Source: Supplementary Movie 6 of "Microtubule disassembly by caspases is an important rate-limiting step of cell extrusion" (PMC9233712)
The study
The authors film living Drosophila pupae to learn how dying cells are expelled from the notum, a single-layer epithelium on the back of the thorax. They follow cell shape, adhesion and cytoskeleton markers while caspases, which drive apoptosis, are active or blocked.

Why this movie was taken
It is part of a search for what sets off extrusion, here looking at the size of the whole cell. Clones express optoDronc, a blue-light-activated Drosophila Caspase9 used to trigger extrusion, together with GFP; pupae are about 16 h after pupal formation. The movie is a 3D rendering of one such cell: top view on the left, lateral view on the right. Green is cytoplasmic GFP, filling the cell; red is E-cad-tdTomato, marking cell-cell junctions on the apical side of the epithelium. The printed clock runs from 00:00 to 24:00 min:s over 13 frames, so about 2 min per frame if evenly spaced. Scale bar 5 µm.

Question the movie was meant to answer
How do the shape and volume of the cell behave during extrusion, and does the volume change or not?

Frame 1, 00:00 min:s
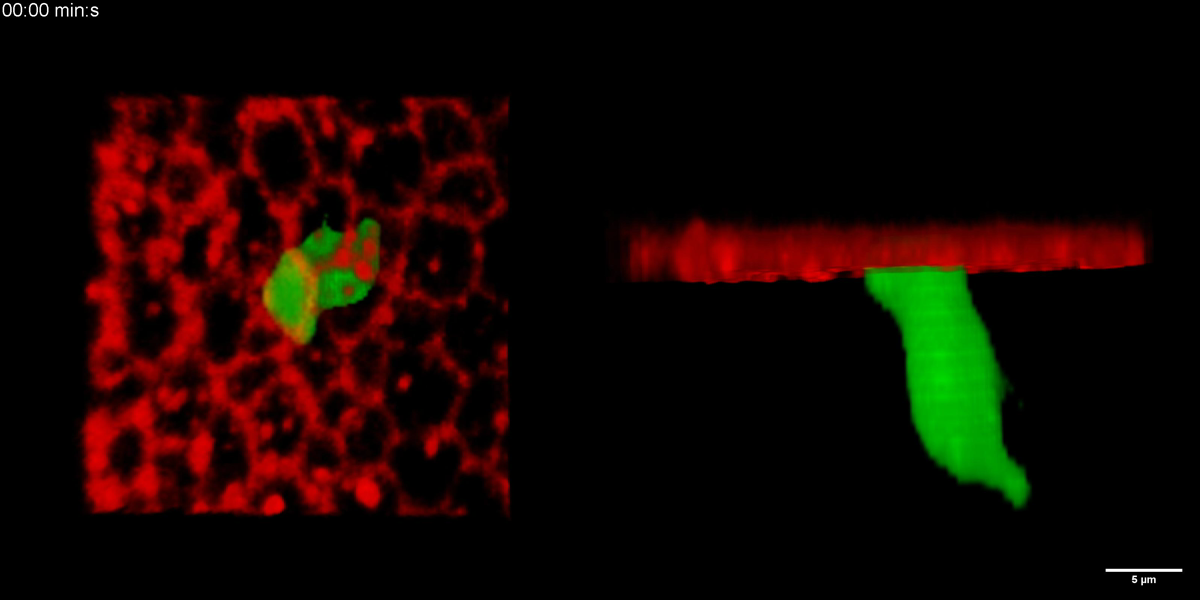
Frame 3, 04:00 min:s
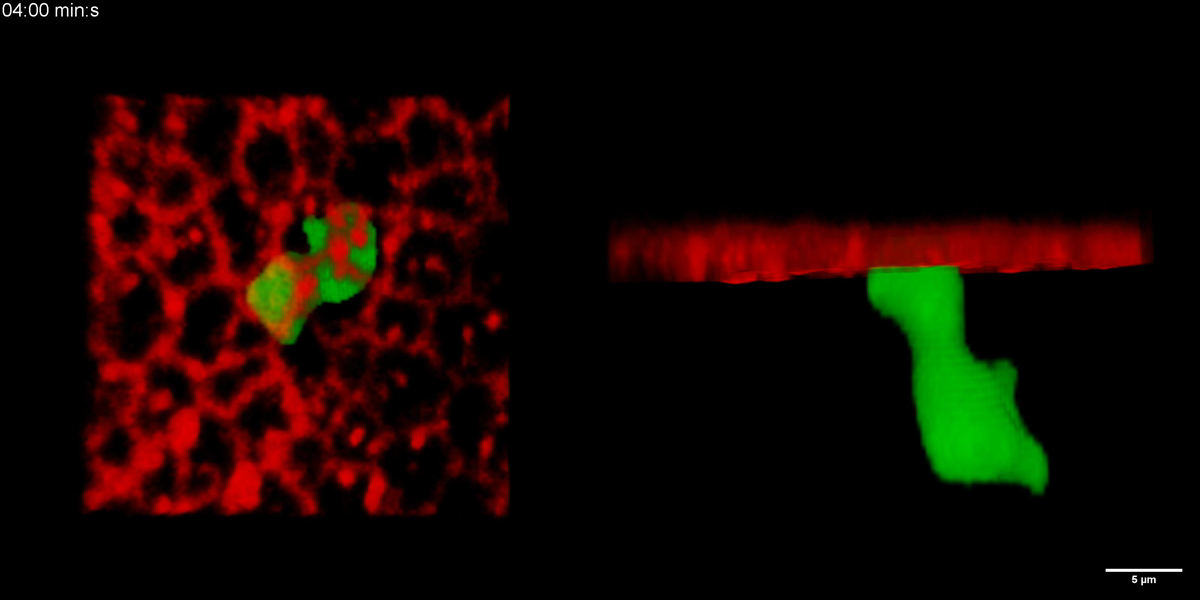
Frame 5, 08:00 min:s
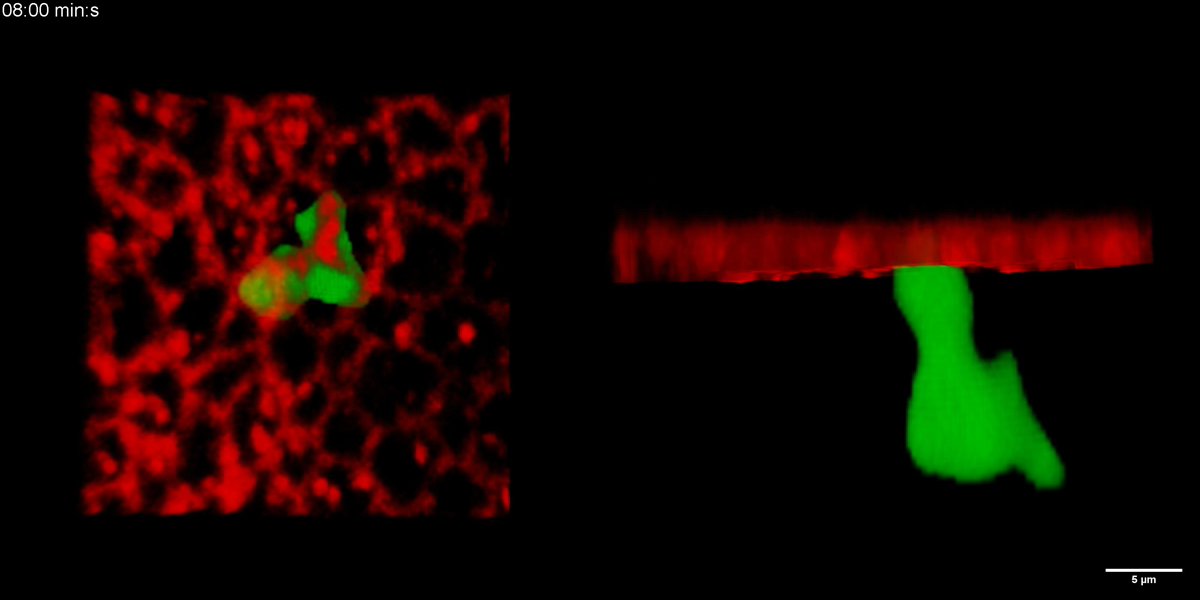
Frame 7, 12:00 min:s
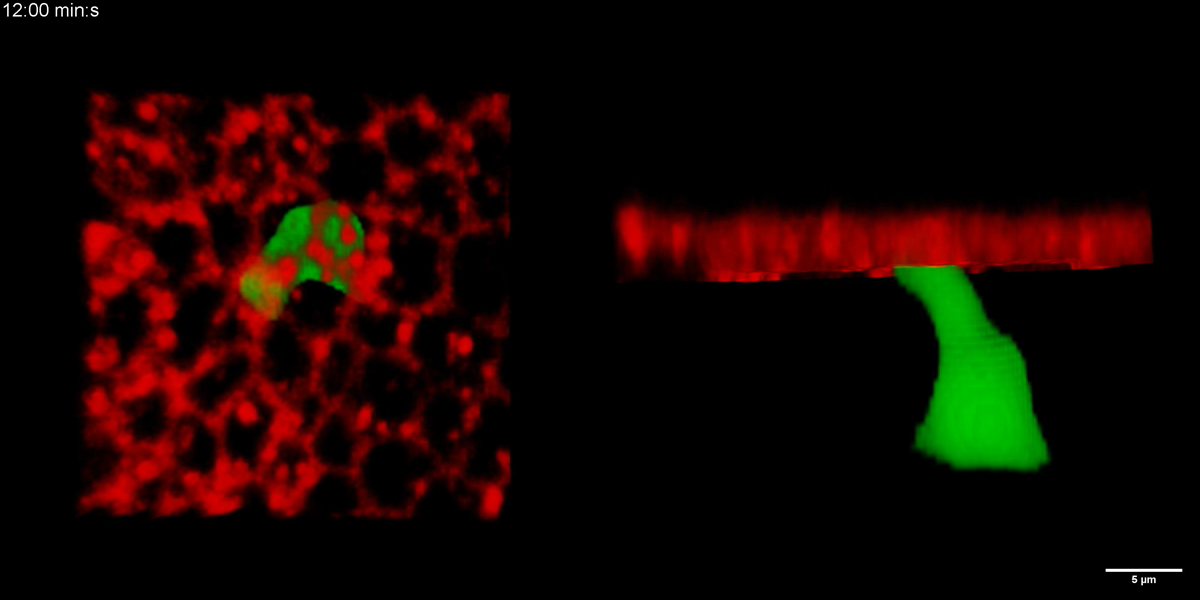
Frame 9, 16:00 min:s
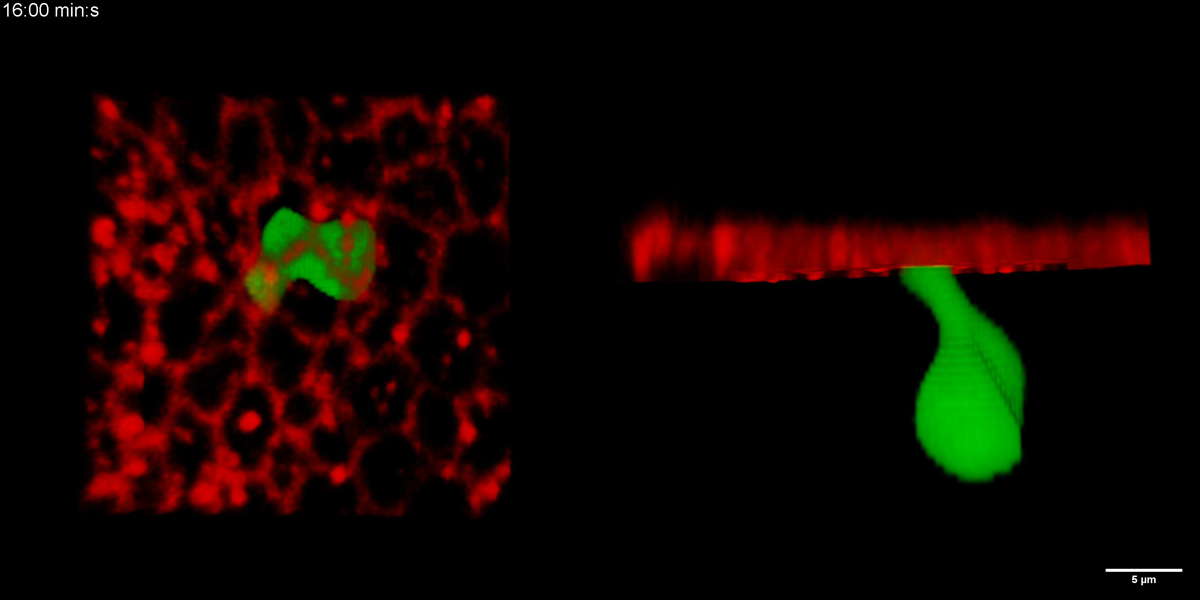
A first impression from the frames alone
A subapical neck narrows before the apex has closed appreciably. Seen: in side view the waist thins from about 5 to 3.7 µm within 2 min and the deeper body swells, while the apical width falls by only a few per cent (about a tenth by 04:00). Known: extrusion is usually described as junctional actomyosin constriction followed by basal displacement. Inference: the first mechanical change in this cell may be lateral, from lateral cortical tension, squeezing by neighbours below the junctions, basal nuclear movement, or softening after microtubule loss. Cytoplasm would then move basally before the apical ring does most of its work. This is one cell, and the start relative to caspase activation is unknown.

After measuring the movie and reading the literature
Dying cell's outline thins below its wide top
In one fly skin cell pushed into death by light, the side outline about 5 µm below the surface thinned by roughly a third within 4 minutes while the top changed little, but this was seen from one direction only and the waist re-widened by 10 minutes, so it may be an ordinary shape fluctuation.

The tests that would give this finding mechanical meaning cannot be run here: cross-section by depth in other optoDronc cells, the same in inactive neighbours, and a label for nucleus or myosin. The count is one cell of one. In the only other lateral cell series found, an EB1-GFP cell shown as stills, no early waist is visible.

What is seen is real. In the side view the GFP cell starts as a tilted column and gains a waist roughly 5 µm below the E-cadherin plate. From 00:00 to 04:00 the narrowest horizontal width drops from 5.7 to 3.6 µm and the inscribed width from 4.7 to 3.5 µm, while the apex goes from 6.7 to 6.1 µm. Five thresholds agree. The side camera looks along the top view's x axis, so I traced the apical face from above: within tracing error to 04:00, then a third smaller at 08:00. The apex had not shrunk unseen. The neck has no second view, so a smaller cross-section is inferred.

Several measurements speak against reading the waist as the first step of extrusion. At fixed depth it reopens from 3.5 µm at 06:00 to 5.2 µm at 10:00, by a step as large as the one that made it. The band just under the apex did not thin early, the band 7-9 µm deep narrowed at 06:00, and the deep outline fell by a third between 08:00 and 14:00 before recovering. Frame 1 may also lack a dim shoulder.

I therefore put ordinary fluctuation of an irregular cell body first, about 45%; the authors call the basal shapes very convoluted. A basal shift of nucleus and cytoplasm at constant volume is next, about 30%: the paper reports no significant volume change and marks apical reduction with basal increase in this very cell, and apoptotic leg cells end with that shape. One-sided viewing and active lateral tension share the rest.

The source paper shows the apical-to-basal transfer, not the order; its stills skip those minutes, and its optoDronc plots are apical. Leg cells constrict apically first; ovarian polar cells are remodelled laterally first, over hours. What is left as new is an order seen once. The authors' 13 cells, sectioned by depth beside inactive neighbours, would settle it.

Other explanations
A. Basal shift of bulky content (nucleus, cytoplasm) at about constant volume, around extrusion onset (about 30%). For: thinning above with widening 10-12 µm down; no significant mean volume change (Supplementary Fig. 2e, n=6); basal nucleus, narrow apical part and large basal body in apoptotic leg cells; lower nucleus late in Supplementary Fig. 4d, by eye. Against: waist reopens; the 7-9 µm band narrows at 06:00; no nuclear label.
B. Rotation or flattening seen from one side, or frame-1 segmentation (about 15%). For: one view axis, specks. Against: inscribed width and five thresholds agree and thinning continues to frame 4.
C. Active lateral tension or squeezing by neighbours as first step (about 10%). For: waist precedes apex. Against: reopening, no myosin or neighbour label, 0 of 1 in Supplementary Fig. 4d.
Microtubule loss could lie upstream of A or C; the paper finds it concomitant with apical perimeter loss in 15 optoDronc cells (Fig. 4c,d), but it is not labelled in this cell.

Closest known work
Nearest: PMC9233712 (source, opened): same cell, apical reduction with basal increase; it does not give the order of neck and apex.
PMC6658619 (opened): Drosophila leg apoptotic cells end with a narrow apical part, basal nucleus and large basal body; same end shape. It names apical constriction as the first remodelling step, which differs from a neck-first order.
PMC5520696 (opened): ovarian polar cells are enveloped laterally, then apically, before apoptosis; same lateral-first order, but by neighbour envelopment over hours, in another tissue.
PMC12005724 (abstract passage only): simulated apical contraction gives a drop shape; the apex leads.
PMC6609679 (search abstract only): apico-basal force at the start of EMT delamination.
Left as new: only the order, a transient subapical waist minutes before apical area loss, in 1 notum cell.

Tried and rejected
Automatic yellow-pixel count for apical area: overlying E-cadherin puncta make it jump (3202, 2850, 3112, 3365), replaced by hand tracing. Tilt alone: inscribed-circle neck still falls 25%. Threshold choice: same order at five thresholds. Hidden apical shrinkage along the unseen axis: traced x extent stays 51-55 px in frames 1-5. Steady closure of the waist: rejected by its reopening. Basal shift as preferred account, in my first draft: demoted because the reopening step matches the closing step. Repeat in Movie 14: no depth.

